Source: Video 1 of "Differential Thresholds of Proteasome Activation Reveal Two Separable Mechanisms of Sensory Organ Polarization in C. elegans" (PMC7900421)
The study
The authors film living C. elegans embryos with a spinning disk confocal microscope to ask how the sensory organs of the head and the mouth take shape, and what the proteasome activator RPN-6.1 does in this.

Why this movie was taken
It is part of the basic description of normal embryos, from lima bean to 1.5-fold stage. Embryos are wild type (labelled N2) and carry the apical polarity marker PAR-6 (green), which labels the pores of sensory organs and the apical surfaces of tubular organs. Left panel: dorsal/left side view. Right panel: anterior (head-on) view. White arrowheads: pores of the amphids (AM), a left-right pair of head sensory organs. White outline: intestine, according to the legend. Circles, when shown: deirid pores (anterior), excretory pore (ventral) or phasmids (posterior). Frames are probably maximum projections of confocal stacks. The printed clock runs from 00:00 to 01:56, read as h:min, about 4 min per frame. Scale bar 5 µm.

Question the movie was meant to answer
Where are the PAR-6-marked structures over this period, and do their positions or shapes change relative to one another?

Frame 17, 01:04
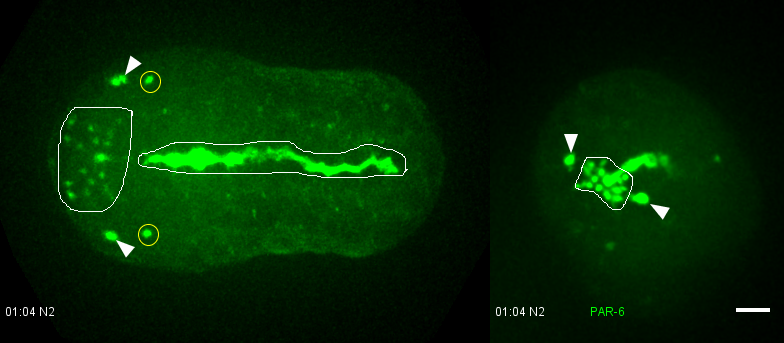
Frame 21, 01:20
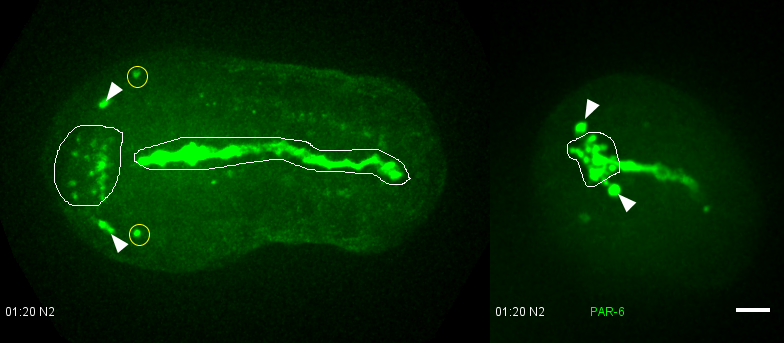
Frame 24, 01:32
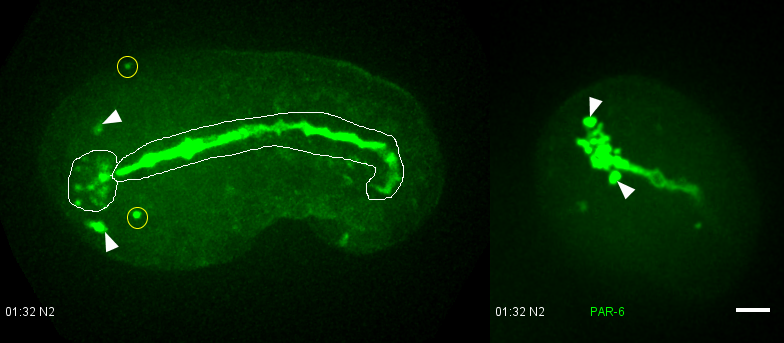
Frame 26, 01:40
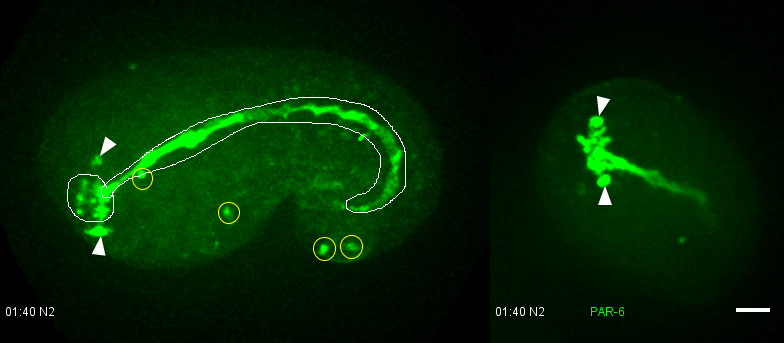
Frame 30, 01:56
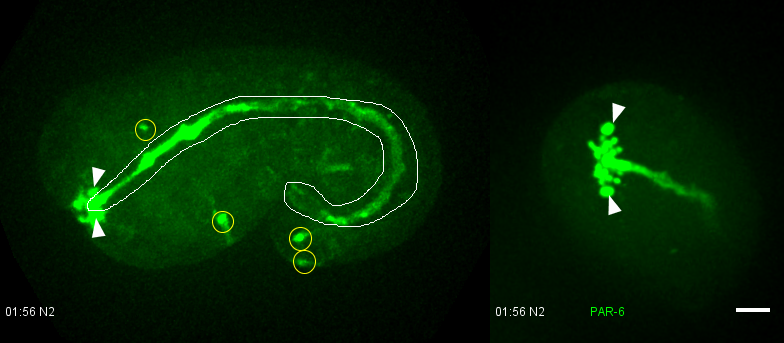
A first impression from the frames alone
The foregut lengthens unevenly: the neck behind the mouth stretches while the pharyngeal swellings behind it keep nearly the same spacing. Two swellings can be followed along the pharyngeal tract. By eye, from 01:32 to 01:56 the thin tract ahead of the first swelling roughly doubles (about 5 to 11 µm), while the swelling-to-swelling distance grows only about 10-15%. Both segments run in nearly the same direction, so roll or bending should lengthen both by similar fractions. This suggests that strain, or new apical surface, is concentrated in the short stretch linking mouth and pharynx (probably arcade and buccal cells), with the rest of the pharynx mechanically stiffer or held. The notes describe the neck but not this contrast. Lengths are rough, and the front tip merges with oral-array signal.

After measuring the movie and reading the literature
Neck out-stretching the pharynx fails to repeat
In one of three worm embryos the thin link behind the mouth seems to stretch more than the pharynx, partly because new signal fills a gap and the embryo rolls; in the other two the pharynx lengthens while the link stays level or shortens.

What cannot be tested comes first: there are no unprojected stacks, cell markers or laser cuts here, so strain, stiffness and cell identity are open. The comparison that could be run, in other embryos, came out against the claim: the pattern appears in 1 of 3 embryos.

The first reader saw the thin tract behind the mouth double while two pharyngeal swellings kept their spacing. In Video 1 and its cleaner duplicate, Video 6, the visible tract does go from about 5.5 to 10 µm between frames 24 and 30, while the spacing goes from 5.9 to 7.1 µm. Part of this is new signal: at frame 24 a dark gap still separates the tract from the oral array, and by frame 25 it is bridged. Measured to the array, the neck gains 20-41% depending on endpoint, against 20% for the swellings. Nor is the spacing steady over the reader's range: from frame 22 to 30 it grows by 48%, the neck by 15%.

One result favours the reader. From frame 25, after bridging, the neck outgrows the swellings with every endpoint (33-50% against 15%), and along the image's long axis too (20-32% against none). The embryo rolls from dorsal to side view during frames 22-27, but a roll about the long axis cannot produce that last part. Array movement, head bending or a real brief stretch in this embryo could.

The other embryos do not repeat it. In the Video 9 control, frames 10 to 19, spacing rises from 7.7 to 11.3 µm, mostly along the long axis, while the neck stays level (7.1 to 7.0 and 7.8 to 7.4 µm at two endpoints; 10.9 to 9.2 to the array centre). In the lower Video 3 embryo, frames 19 to 24, spacing rises from 5.1 to 6.4 µm and the neck falls, 9.0 to 8.0 µm at the middle endpoint. Some turning occurs in Video 9 as well, and stages are only roughly matched, so I do not claim the reverse as a rule.

Seen: in three of three embryos a gap closes and a thin link appears; in all three, spacing between the swellings grows. Inferred: that the link is arcade cells, and that the first swelling is one material point. Untested: where strain lies and what is stiff.

The source paper shows the gap or thin neck in Figures 1A, 2B, 4A, 5A and 6A and describes arcade cells joining pharynx to mouth, without segment lengths. The nearest paper opened, PMC4395870, already describes linkage followed by pharynx lengthening under tension. What remains is a small projected-length comparison that does not support the proposed local strain.

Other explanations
Real neck-concentrated stretch in this embryo, late and brief (about 20%). For: frames 25-30 numbers above. Against: Video 9 frames 10 -> 19, spacing 7.7 -> 11.3 µm, neck level (50: 7.1 -> 7.0; 80: 7.8 -> 7.4; end: 10.9 -> 9.2); Video 3 frames 19 -> 24, spacing 5.1 -> 6.4, neck 50: 8.5 -> 6.3, 80: 9.0 -> 8.0, end: 10.1 -> 9.0. It also cannot show that the pharynx is stiffer. 
Roll alone (about 10%): does not explain the x excess after frame 25. 
sw1 is not one material point, PAR-6 having redistributed (about 25%, compatible with the others): would weaken both the reader's contrast and my spacing figures. 
Two phases, pharynx first and neck later: fits Video 1; not seen in Videos 3 or 9, though their stages are not matched to Video 1 exactly.

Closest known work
Nearest opened: PMC4395870 (FBN-1, eLife 2015). Same: pharynx initially unconnected, linked between comma and 1.5-fold, then lengthens; an extension-spring model with pharynx resisting stretch. Differs: no neck-versus-swelling comparison in the passages read. What is left as new: only a segment-length comparison in three projected embryos, and it does not support the claim. 
PMC7544503 (passages opened): pharynx retraction drives neuroectoderm inward; no such lengths in what I read. 
PMC2686152 (passages opened): genetics of cell re-orientation, no lengths in what I read. 
Portereiko and Mango 2001, cited there, was not available to open. PMC3764189 seen as abstract only.

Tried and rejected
Brightness-threshold tract front as neck endpoint: confuses gap filling with stretch. A check rows for Video 9 and for Video 6 from frame 28: invalid, because masking white overlays also removed tract where green and magenta overlap; repeated without the mask in a check. A check's Video 3 rows and Video 6 frames 24-26 kept their swelling peaks; only its Video 3 rows are used. Video 9 frames 20-22: the head turns (tract becomes horizontal), so the later neck fall (50: 6.7 -> 5.9) is not used. My first report called Videos 3 and 9 side view throughout: too strong, since a deirid-like spot in Video 9 drifts 69 -> 88 px in y over frames 8-16, so some turning occurs there. In Video 9 the neck shortening to 'end' is all in y (x 8.4 -> 8.6 µm), so I now say 'level', not 'shortened'; the spacing growth is in x (6.7 -> 10.1 µm), so roll does not make it. Head-on panel for depth: not matched to the left panel. RNAi rows of Video 9: not measured.

